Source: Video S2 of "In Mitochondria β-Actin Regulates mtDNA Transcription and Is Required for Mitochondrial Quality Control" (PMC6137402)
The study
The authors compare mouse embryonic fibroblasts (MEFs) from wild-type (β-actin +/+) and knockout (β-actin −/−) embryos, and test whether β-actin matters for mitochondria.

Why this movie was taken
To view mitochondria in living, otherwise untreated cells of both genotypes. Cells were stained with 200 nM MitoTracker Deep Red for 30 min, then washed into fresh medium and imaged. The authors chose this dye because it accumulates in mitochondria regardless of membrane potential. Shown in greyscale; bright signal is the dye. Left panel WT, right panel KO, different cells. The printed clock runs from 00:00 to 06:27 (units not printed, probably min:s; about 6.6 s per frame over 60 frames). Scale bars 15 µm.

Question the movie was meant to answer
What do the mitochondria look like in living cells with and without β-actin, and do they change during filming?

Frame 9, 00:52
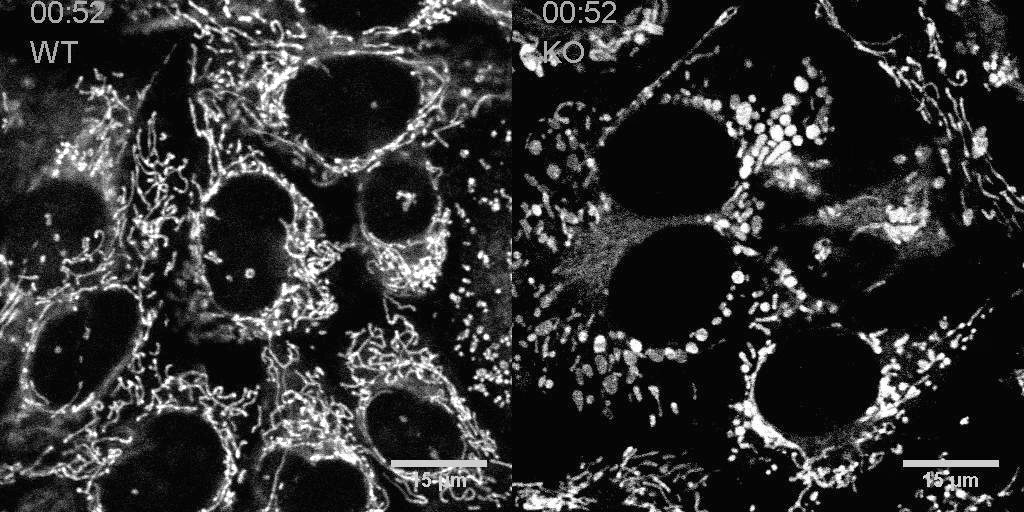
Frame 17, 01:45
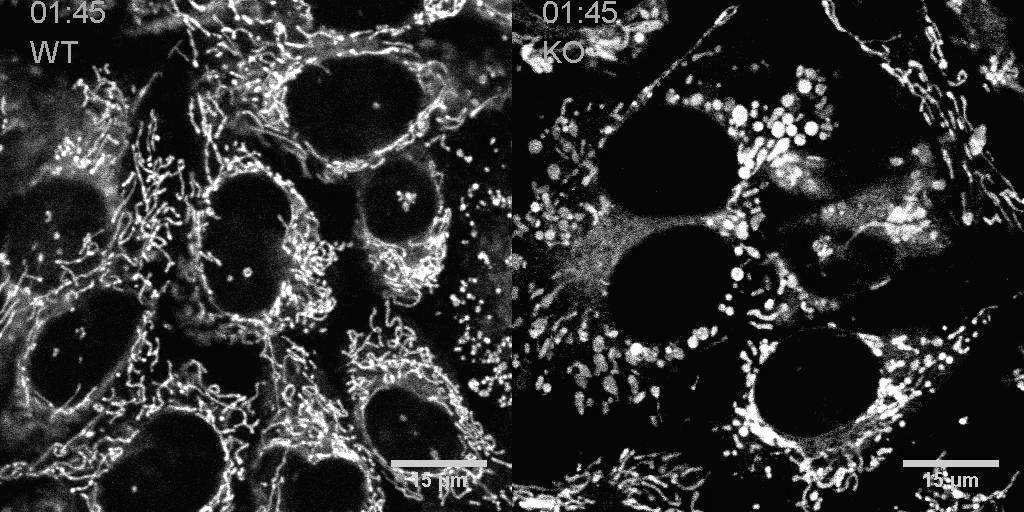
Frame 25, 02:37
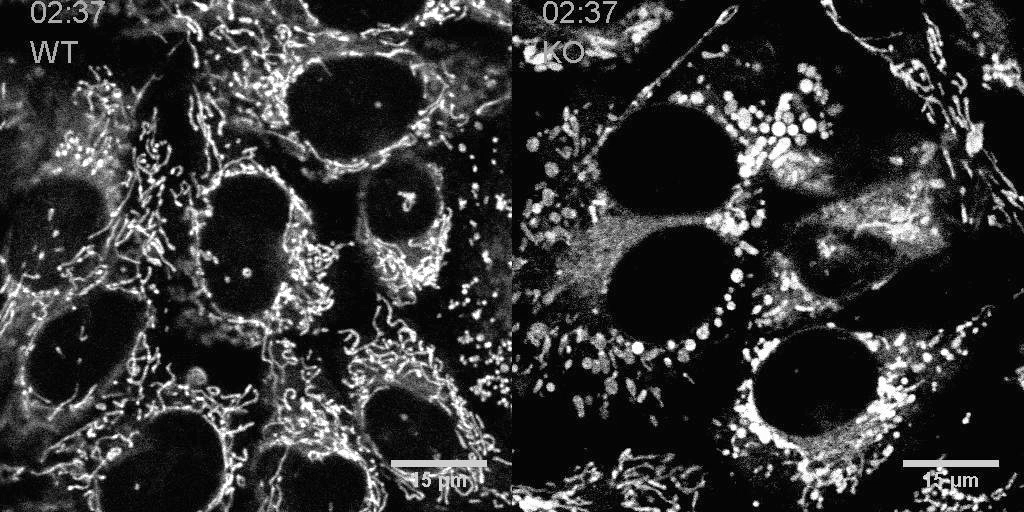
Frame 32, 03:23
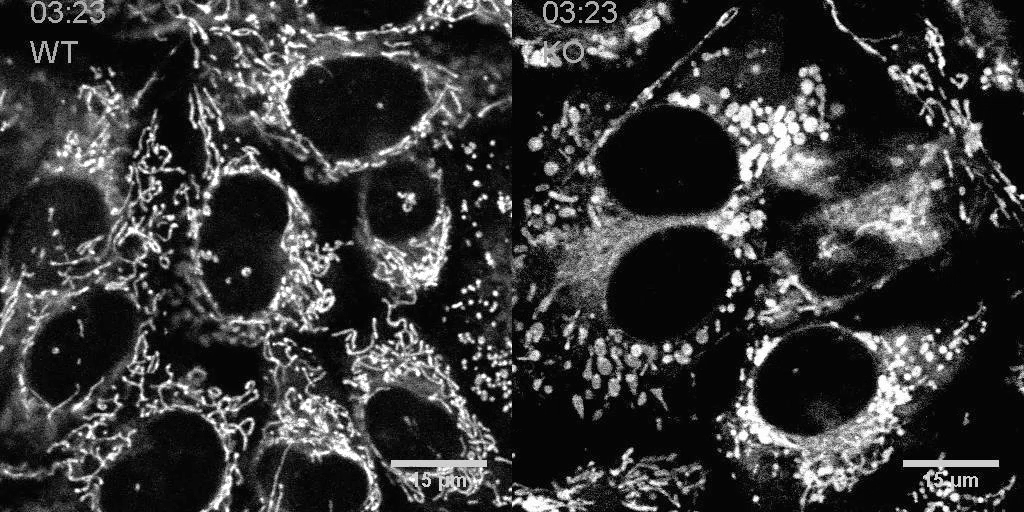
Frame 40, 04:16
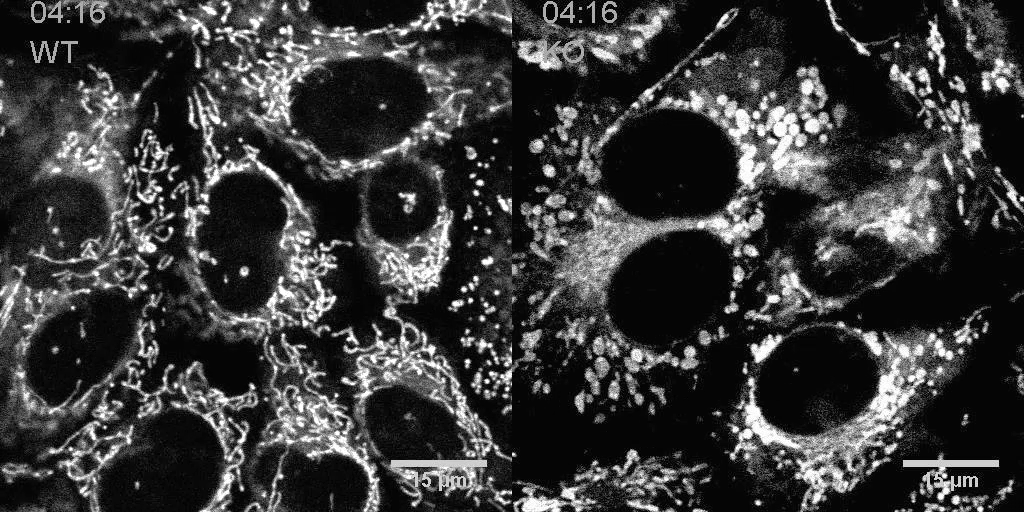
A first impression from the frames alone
The evenly spaced file may be a pearled tubule, with beads still joined by thin necks. Seen: a file of round bodies follows the nuclear edge and is most regular near 02:17-02:50. The bodies tend to be larger toward the cleft and smaller farther along. Around 04:03-04:42 some are stacked in dumbbell- or string-like forms that look joined. Established elsewhere: membrane tubes under raised tension or osmotic stress can pearl into regular beads, and mitochondria can do this without dividing. Inference: part of the file could be one or a few pearled mitochondria lying in a narrow strip of cytoplasm. The notes explain it as separate bodies slid into place, which does not explain regular spacing or possible links.

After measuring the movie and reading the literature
Bead row: mostly separate swollen mitochondria
In one cell lacking β-actin, a row of round mitochondria beside the nucleus looks like beads on a string, but every neighbouring pair shows a dark gap at some time and the spacing is no more regular than chance, so it is probably a line of separate swollen mitochondria, although short-lived or invisible links are not ruled out.

The direct tests of a link, matrix exchange and super-resolution of necks, cannot be run on this film. What follows concerns one file in one knockout cell.

Cells without β-actin here hold many swollen, round mitochondria, and a file of them lines one nucleus. The first reader asked whether this is a pearled tube with beads joined by necks. I followed nine bodies along the file and a dimmer one beside it, over frames 7-46, and corrected one faulty track.

Regular spacing is not confirmed. For all nine bodies, spacing matches random packing in 5 of 5 frames between 22 and 26 (P 0.25-0.52). A six-body stretch chosen by eye leans toward regular (P 0.10-0.27) without passing; five gaps give little power. Sizes follow no steady gradient.

Links are ambiguous. All 11 tested pairs show a dark gap in at least 5 frames. However, all 11 also look bridged in at least 2, and one pair, G-H, is bridged in 21 of 28. A thin strand beside the file remains visible at 27-80 grey levels, so a neck that bright would be seen, but finer ones would not. The joined look late in the film is therefore real, but contact, overlap and a neck cannot be separated.

Neighbours change. F lies 1.5 µm from H at frame 26, is 4.8 µm away at 39 and reaches E by 43. E and D part from 2.0 to 3.9 µm. G-H and D-C open and close again. Against independence, neighbours move slightly more alike than non-neighbours (-0.01 to 0.44 against a mean of -0.04), though even two ends of one rod reach only 0.40. The order along the nucleus is also largely kept.

Taken together, separate swollen mitochondria in a single layer fit best. A tube through the whole file is unlikely; two- or three-lobed mitochondria within it remain possible. The cause of the arrangement is untested.

One row in the knockout panel of Video S3 is similar. Its outer members are separated by background, but its inner ones may be thinly linked at first. Video S1 is transmitted light and cannot be used.

The source paper already reports swollen, bulbous knockout mitochondria, citing this movie, and its STED images show some with narrow tails. Pearl-necklace mitochondria are known in fibroblasts, and a review asks for a tubule seen to bead, which this film does not show. What is left as new is only the description of one file.

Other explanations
1. One pearled tube through the whole file (about 4%). For: look, bridging, weak motion coupling. Against: gaps in 11 of 11 pairs, changing neighbours, irregular spacing. A flexible tube with invisible necks cannot be fully excluded, because the order along the nucleus is largely kept.
2. Short beaded mitochondria of two or three lobes within a file of otherwise separate ones (about 15%), G-H or late I-G/H. For: long bridged runs; G-H correlation 0.44, like rod ends at 0.40. Against: G-H dark gap at 22, 23, 25-27 and 2.3 µm apart; I-G dark gap in 26 of 37 frames.
3. Earlier pearling then division: untestable, bodies are round in frame 1.
4. Phototoxic pearling: a known fibroblast effect; onset not seen here, untested.
5. Bodies moving in and out of focus: one plane only, so bodies can overlap in projection or leave the plane; untested and affects both gap and bridge counts.

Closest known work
Nearest: PMC6137402 (source, opened at passages): same movie, same round swollen mitochondria. Left as new: only that they form a file and how its members move, in one cell; this is descriptive.
PMC11853634 (opened at passages): pearl-necklace mitochondria in fibroblasts with reduced fission under red dyes and laser, membranes intact by tomography. Continuity is shown there, not here.
PMC13627768 (review, opened at passages): requires a tubule seen to bead with a continuous contour; otherwise swelling or indeterminate. This file was not seen to form from a tubule.
PMC5762872 (opened at passages): CCCP turns tubes into globular mitochondria without fission. Same shape, other trigger.
PMC10998583 (not opened, search listing): tail-like tubules under tension; a lead only.

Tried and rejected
E-D distance of 4.1 µm at frame 30: withdrawn, tracker error on E; corrected maximum 3.9 µm at frame 35. Motion correlation as deciding test: too weak. WT tubules as neck control, 0 of 27 below 25: partly circular because chosen by brightness. Brightness differences between neighbours: saturated, not used. S3 row as clean support for separation: rejected, because its beads nearest the large body have valleys of 33-51 above a nuclear background of 16 at frames 1-5, so a thin link is possible there; farther members read 12-24, about background, from frame 1 on.

